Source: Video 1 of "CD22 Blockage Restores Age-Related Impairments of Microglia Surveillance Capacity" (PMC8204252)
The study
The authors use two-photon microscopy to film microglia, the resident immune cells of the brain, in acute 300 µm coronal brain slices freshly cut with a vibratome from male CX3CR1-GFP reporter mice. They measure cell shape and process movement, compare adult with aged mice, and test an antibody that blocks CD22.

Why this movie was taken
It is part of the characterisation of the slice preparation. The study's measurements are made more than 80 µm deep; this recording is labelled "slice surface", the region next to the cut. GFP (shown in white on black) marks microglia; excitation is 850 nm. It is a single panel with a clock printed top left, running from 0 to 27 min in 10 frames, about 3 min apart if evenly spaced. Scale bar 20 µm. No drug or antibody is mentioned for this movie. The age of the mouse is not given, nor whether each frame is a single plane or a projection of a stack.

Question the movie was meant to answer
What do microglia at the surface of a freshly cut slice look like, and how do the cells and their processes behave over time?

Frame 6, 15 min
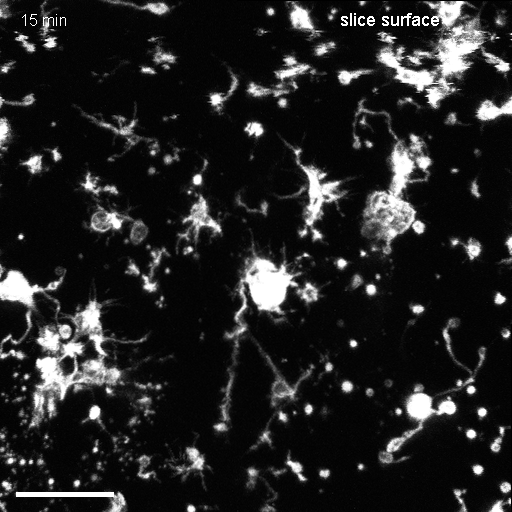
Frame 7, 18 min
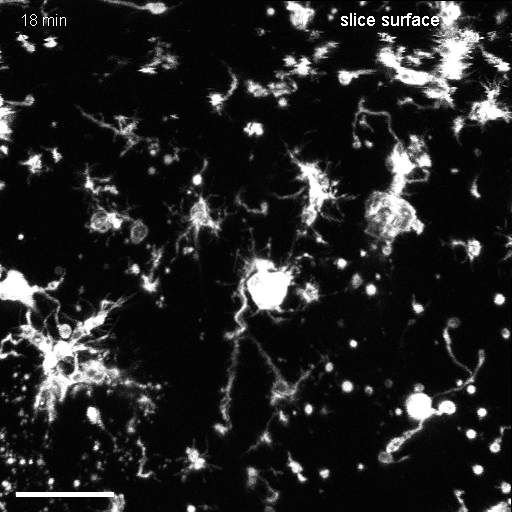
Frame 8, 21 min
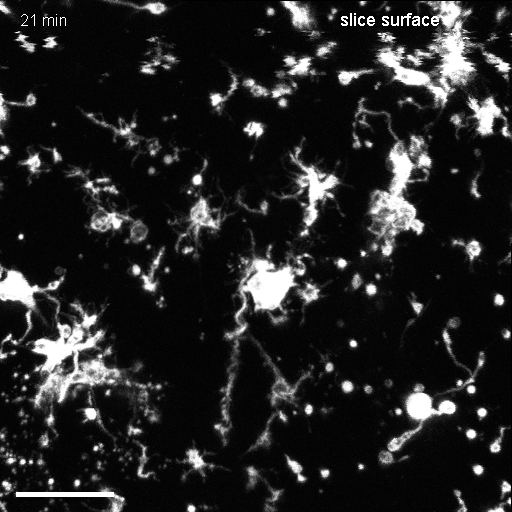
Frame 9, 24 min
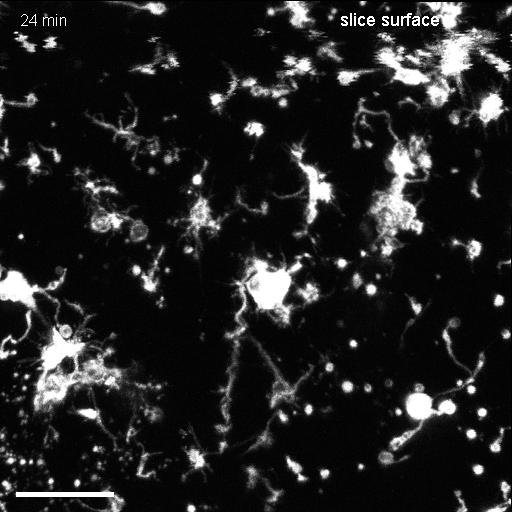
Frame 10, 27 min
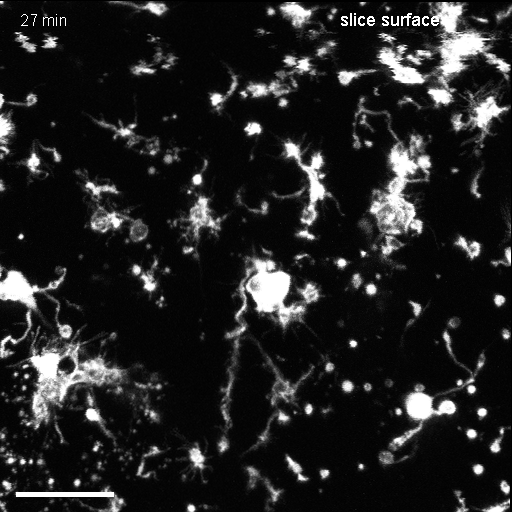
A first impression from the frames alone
One arm of a small Y-shaped piece rounds into a separate sphere and does not recover. Seen: from 0 to 15 min the piece keeps two arms. At 18 min the shorter arm condenses. From 21 to 27 min a smooth ball about 2 µm wide sits in its place with no visible link to the body, and the other arm shortens by 27 min. Most remodelling elsewhere reverses in 3–6 min, but this looks one-way. Inference: it may show how some of the many GFP-filled spheres form, by local rounding and pinching-off of a process that seals and keeps its GFP. None of the notes describe it.

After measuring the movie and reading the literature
A static microglia scrap suddenly becomes a ball
At the cut face of a brain slice, one small angular piece of fluorescent microglia sat unchanged for 15 minutes, then within two frames (about 6 minutes) pulled in its corners and became a ball about 2 µm wide that stayed round until the movie ended, although a dim gap already divided it from its neighbour at the start.

What could not be tested comes first: whether the piece was joined to its neighbour, whether its membrane was sealed, whether it was alive, and why it changed. The result is one event in one movie.

When a slice is cut, microglia near the blade are expected to be torn. In the paper's depth scan, a roundness detector counts 48 round GFP bodies at the surface, 15 at 15 µm and at most two below about 65 µm, without correcting for dimming. Does this movie catch one forming?

One piece does become a ball. For 15 minutes the left arm of a Y-shaped object is a fixed triangle with a faint tail (successive correlation 0.97-0.98). At 18 minutes its mass condenses while both corners are visible; from 21 to 27 minutes it is a smooth ball. Circularity rises from 0.54-0.73 to 0.90, area falls 26% and summed fluorescence 10%, though about 9% was already lost between 6 and 15 minutes. The vacated corners fade. Drift is at most 0.3 px and nearby objects are steady. Of 40 angular pieces, six were static beforehand and one of six changed sharply.

The proposed pinching-off is weaker. A dim gap divides the triangle from the body in the first frame. Its minimum is 26 at 0 min, 20-22 at 15-18 min, and 46-55 later, when the ball has moved 0.8 µm towards the body. A crude test shows that blur from two separate objects accounts for the gap signal in every frame. So no visible link was lost. A thin neck is still possible, and movement towards the body would fit a tether.

My reading, an inference, is that a scrap separated before filming finally lost its hold and rounded up (about 60%). A living arm balling up through an unresolved neck is possible (about 25%). At 18 minutes processes from the lower-left cell come nearest, 5.9 µm away, then withdraw; one coincidence shows no cause.

I found no second conversion: eight other late round tracks here and six in Videos 4 and 8 fail on inspection. Twenty-two round bodies persist in at least nine of ten frames, so this event cannot say how the others arose. Lack of recovery was followed for only 6-9 minutes.

The paper describes only rounded cell shape and quick processes at the surface; six figures viewed do not show this recording. Microglial fragments (PMC9592609) and rounding of whole microglia in slices (PMC11208608) are known. What is left as new is one filmed rounding: a modest case of an expected process.

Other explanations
1. Living arm retracting into a bulb through a fine neck, with or without pinching off, as the first reader proposed (about 25%). For: movement towards the body; a thin neck is not excluded. Against: no shared motion for 15 min, and the gap did not darken at rounding beyond f6 (22 to 20) before brightening.
2. Pulled, attacked or taken up by another cell (about 7%). For: at 18 min processes of the lower-left cell come nearest, 5.9 µm from the piece (7.7-9.7 µm in f1-6), then withdraw. Against: no visible contact or enclosing rim; one coincidence.
3. Focus change or a ball arriving from another depth (about 5%). Against: neighbouring sphere and dot cluster stay at correlation at least 0.88 and 0.95; intermediate shape at 18 min; signal roughly conserved.
4. ATP-type bulbous tip (about 3%). Video 8 and Figure S3 show many tips on living processes, unlike this single piece.
5. Saturation: rejected, at most 8 clipped pixels.

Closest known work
Nearest: PMC9592609 (opened by keyword). Dying microglia in PLX5622-treated CX3CR1-GFP mice become 'collapsed and fragmented'; fragments lie in astrocyte organelles of 1.52 ± 0.98 µm. Same: GFP-positive microglial fragments of about this size. Differs: drug-induced death; no filming of one piece rounding in the passages read.
PMC11208608 (opened by keyword): whole microglia become more spherical and lose process endings in acute slices. Same: slicing and rounding. Differs: whole cells over 20 min to 5 h.
PMC7982483 (opened by keyword) and PMC13380708 (opened by keyword): live-imaging review and slice protocol; nothing similar in the passages read.
PMC8836137, PMC9514840 and PMC5972400: abstract openings only; embryo fragments and microglial vesicles, distant analogues.
Left as new: only the filmed, timed rounding of one static scrap (1 event). All ten searches gave no direct match; paywalled work was not searched.

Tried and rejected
Drift, focus and saturation as causes. Bleaching: neighbouring sphere 3,467-3,869 and dot cluster 6,555-7,300 stay steady. More conversions: the roundness tracker finds this event, but its 8 other hits here and 6 in Videos 4 and 8 fail on inspection. Progressive neck thinning: not seen. A visible bridge in the gap: not required by the blur test. Other arm's shortening as part of the event: ordinary fluctuation. The first crop was off target. The montage in a check failed on a file-format error and was redone in a check.

